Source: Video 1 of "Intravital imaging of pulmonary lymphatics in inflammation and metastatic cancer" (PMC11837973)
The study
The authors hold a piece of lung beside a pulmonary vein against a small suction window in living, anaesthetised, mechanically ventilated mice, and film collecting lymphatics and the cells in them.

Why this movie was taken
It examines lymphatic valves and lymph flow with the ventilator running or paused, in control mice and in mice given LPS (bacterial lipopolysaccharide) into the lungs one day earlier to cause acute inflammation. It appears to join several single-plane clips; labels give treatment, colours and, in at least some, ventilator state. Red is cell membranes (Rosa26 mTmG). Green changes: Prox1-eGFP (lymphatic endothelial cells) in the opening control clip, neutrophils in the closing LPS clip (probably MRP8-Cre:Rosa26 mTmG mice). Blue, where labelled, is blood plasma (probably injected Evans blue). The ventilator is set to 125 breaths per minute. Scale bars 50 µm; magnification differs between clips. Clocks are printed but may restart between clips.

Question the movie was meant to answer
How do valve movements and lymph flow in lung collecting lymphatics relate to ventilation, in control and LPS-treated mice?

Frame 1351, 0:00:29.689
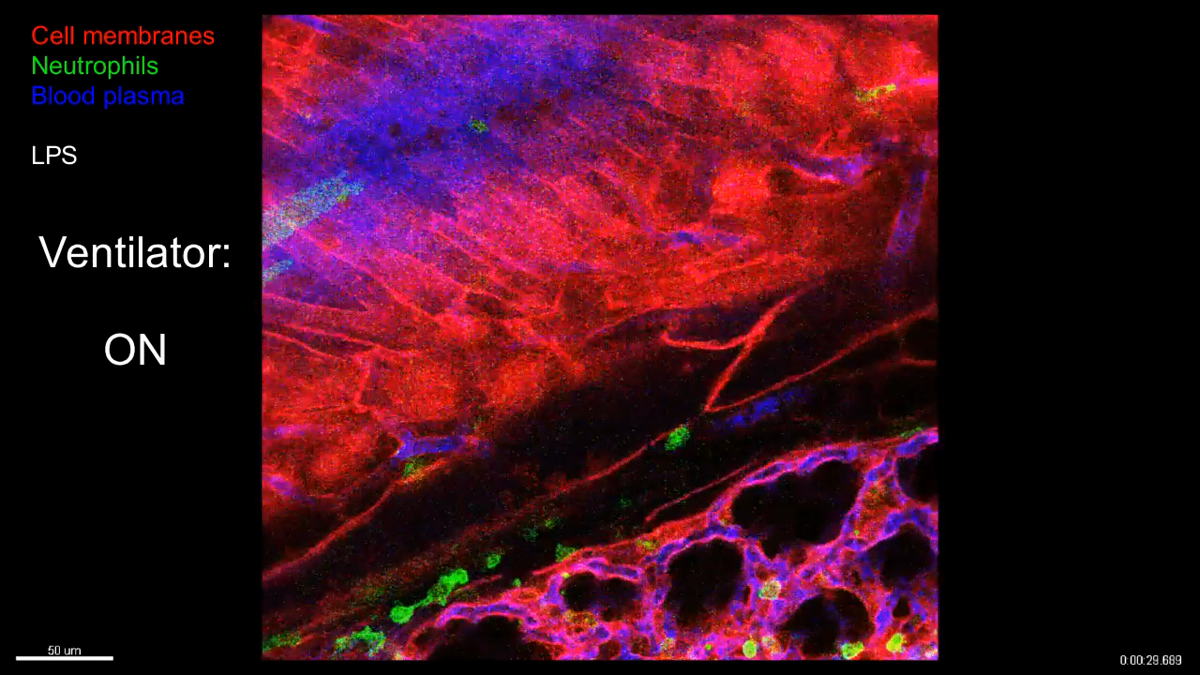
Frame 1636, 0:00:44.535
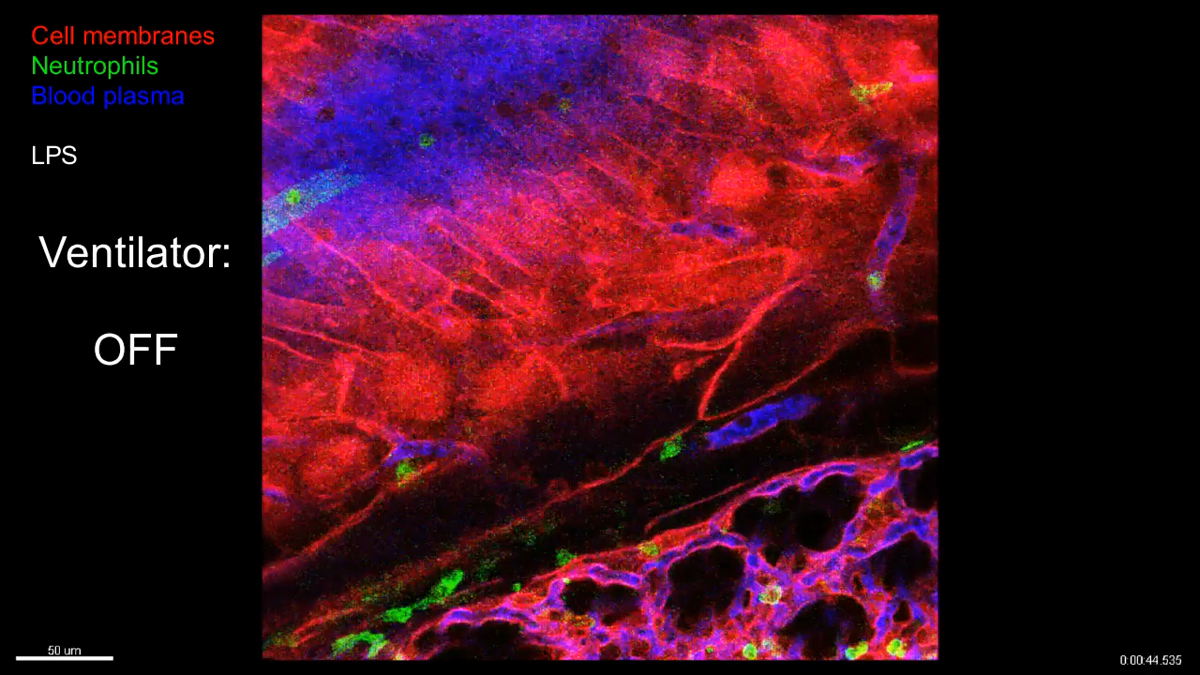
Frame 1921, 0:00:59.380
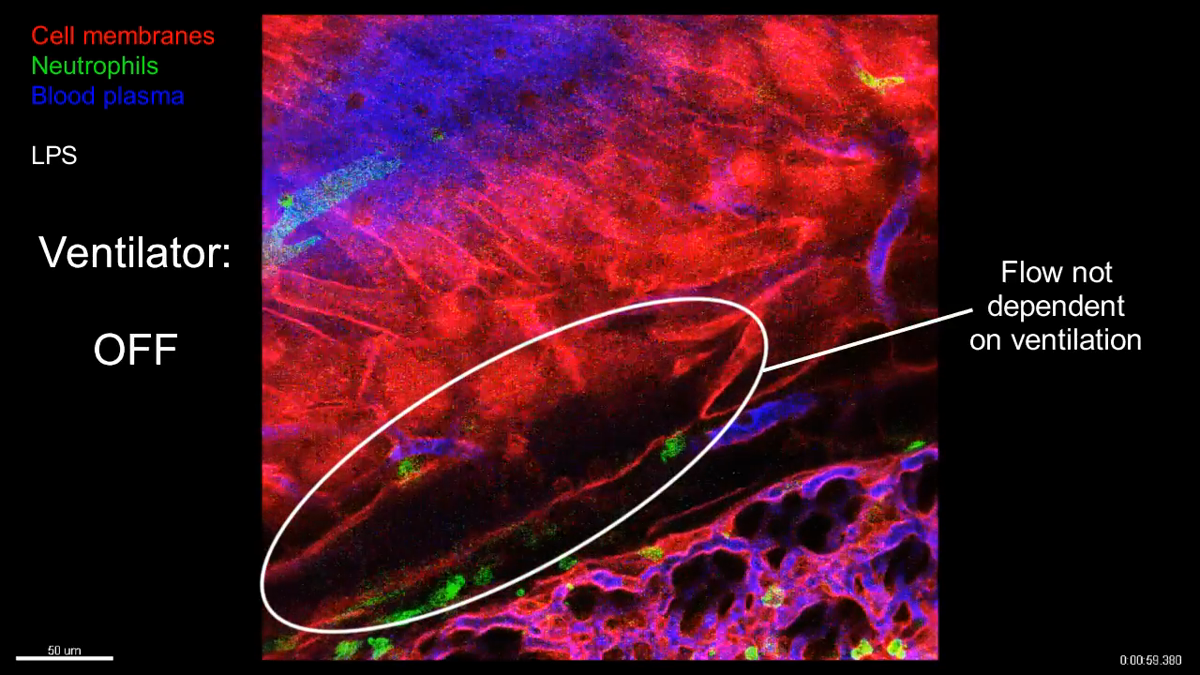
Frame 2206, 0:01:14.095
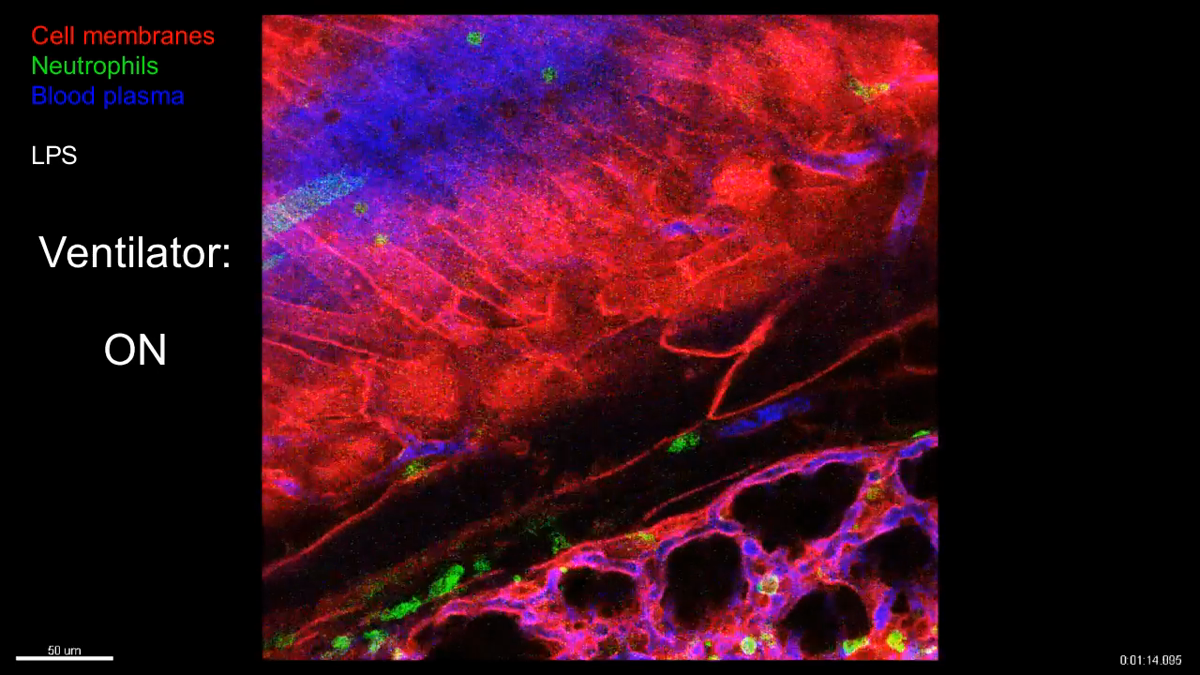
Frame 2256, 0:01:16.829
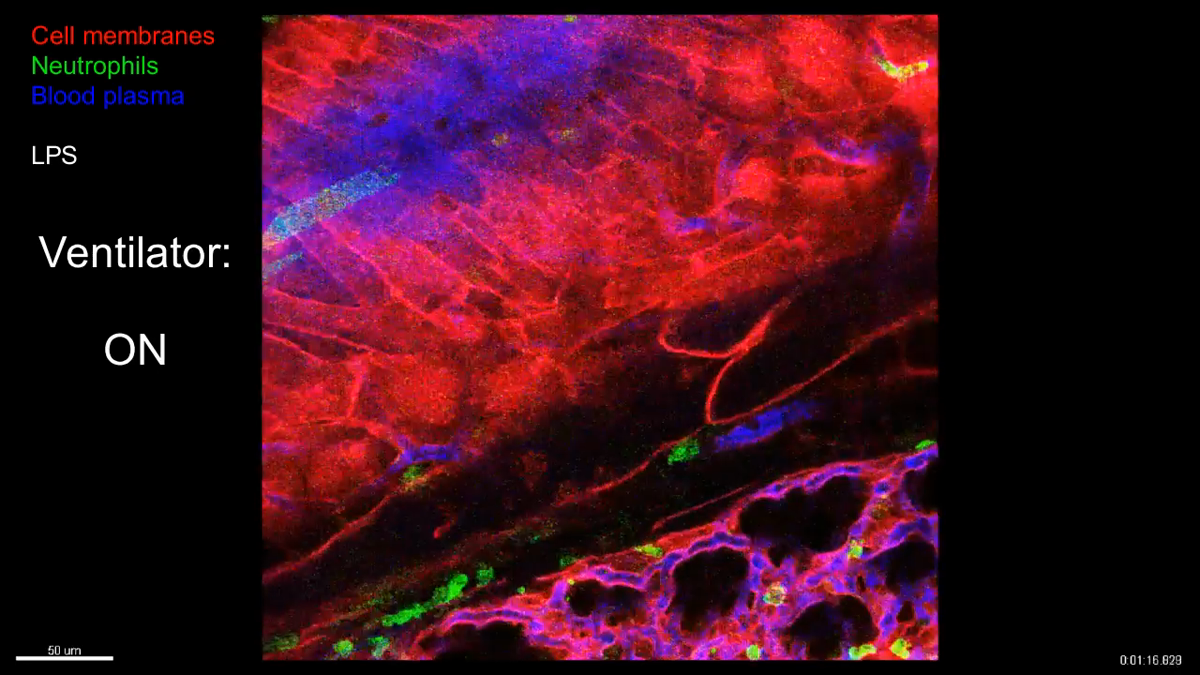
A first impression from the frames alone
A cell clump moves toward the valve in uneven steps with no ventilator breaths. Seen: a label-negative clump enters at about 0:00:58.1 and covers about 145 µm in 1.2 s with a brief stall. That net speed is similar to a cell tracked under ventilation. Established: lung collectors are reported to lack pumping muscle, so another drive is needed. Inference: candidates are fluid inflow from leaky capillaries, continuing lung deflation, a gasp, or pulsing of the neighbouring vein and its probable cardiac sleeve. The clump is the only free tracer followed and appears about 16 s into the pause, so flow may be intermittent rather than steady.

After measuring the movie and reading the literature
Lymph cells creep forward with breathing paused
In one inflamed mouse lung with the ventilator stopped, one clump of cells still moved along a lymph vessel at about 0.1 mm per second, slipping back slightly twice while the tissue pulsed about 3.5 times a second, probably with the heartbeat; the paper already reports and plots this kind of motion.

What this movie cannot show comes first: it holds one clump in one pause in one mouse, with no ECG or airway pressure, and the test of whether the clump's steps follow the tissue pulse was not significant (permutation p = 0.14).

The observation itself is real. With the ventilator off, a clump of red-membrane, neutrophil-label-negative cells enters the lumen at 58.08 s and moves about 206 µm towards the valve in 2.05 s, near 92 µm/s. Tissue moves by at most some 8 µm, and correcting for it leaves the track unchanged, so lymph, not tissue, carries the cells. The "stall" is two slips backwards of about 7-8 µm, stable to how the centroid is measured, although a tumbling clump could imitate them. Some unevenness is sampling, as available frames are 0.13 or 0.26 s apart. One cell followed under ventilation averages 86 µm/s with bigger reversals, so the speeds are alike for this pair; across four mice the paper finds cells slower in pauses (Fig. 2H).

During the pause the breathing motion near 1.8 Hz goes but a sharp tissue jolt continues. Frame by frame it seems to recur every 1.7 s, like a gasp. The jolt, however, reaches different rows in successive frames, as a fast rhythm does in a slow line scan. Giving each row its scan time selects 3.56 Hz, 214 per minute, and rejects 0.57 Hz (0.45 against 0.006 of variance). The heart is the likely source, by inference: the rate is plausible under this anaesthesia and the vein has a pulsing cardiac sleeve. The clump's four shortest steps suit this rhythm, two forward and two back, but four steps prove nothing.

The paper already has the result. The movie is labelled "Flow not dependent on ventilation"; the text reports outflow continuing in pauses after LPS and names extravasation, cardiac motion and extrapulmonary pumping as possible drives. Fig. 2G plots off-ventilator tracks drifting forward, one with about ten regular spikes in three seconds and two much smoother. Figs 1 and S2 add anatomy and distension, not flow. Heart-paced lymph pressure is established in diaphragm and chest wall and expected in lung.

What drives net flow is untested. Leaky-vessel inflow and valve-rectified heart pulses both fit; bulk displacement is excluded and a gasp is unlikely. Whether flow is steady or intermittent cannot be judged from one tracer. What is left as new is small: the pulse frequency in this clip, and a caution that in 7.7-frame-per-second clips a heart-rate pulse can pass for a slow jolt.

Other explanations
Bulk tissue motion: rejected; tissue moves at most about 8 µm and correction leaves the track unchanged.
Gasp: unlikely (5%); jolts are regular from early in the pause, not tied to the clump. No airway pressure.
Display sampling: true in part, but cannot make a cell go backwards.
Tumbling, focus or lateral shift: not excluded for the 7-8 µm reversals; the clump changes shape and shifts sideways by up to 14 µm. Stability to threshold shows the centroid is well measured, not that the same part of the clump is in plane.
Leaky-capillary inflow: fits the drift, untested; proposed by the authors.
Valve-rectified cardiac pumping: fits, untested; cardiac motion is named by the authors. The valve is poorly in plane during the pause.
Continuing deflation: weak; fiducials drift only a few pixels between pulses by then.
Intermittent rather than steady flow: cannot tell; with 1 tracer, absence of cells is not absence of flow.

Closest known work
PMC11837973 (opened), the source paper, is nearest: same flow in pauses, and pulsed tracks in Fig. 2G. Left as new: only the frequency (3.56 Hz) of the tissue pulse in this clip and the proof that its slow appearance is scan aliasing.
PMC11430110 (preprint, passages opened): same claim; the passage read offers only leaky-vessel extravasation.
PMC13071358 (review, passages opened): heart-paced pressure swings of about 5 mmHg in thoracic interstitium and lymphatics, possibly enough alone for lymph propulsion in diaphragm and chest wall; pulmonary lymphatic pressure unmeasured, larger effect expected.
PMC9775868 (review, passages opened): heart-paced lymph pressure in the diaphragm of open-chest paralysed rabbits.
PMC5862895 (search result only): heartbeat-driven airflow in ventilated mouse lungs.

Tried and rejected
Phase correlation where the white ellipse or 'Ventilator off' text lies: pinned by the overlay; replaced by template matching with white masked. Apparent 0.57 Hz jolt as a gasp: aliasing of 3.56 Hz. Clump-pulse locking: not significant, p = 0.14, and 20% of frequencies fit as well. ON v OFF tracer counts for intermittency: too few cells. Heartbeat in the control pause: kept frames too sparse; first regions pinned, later ones gave only slow drift. Could not be run: ECG, airway pressure, heart-rate change, repeat pauses.

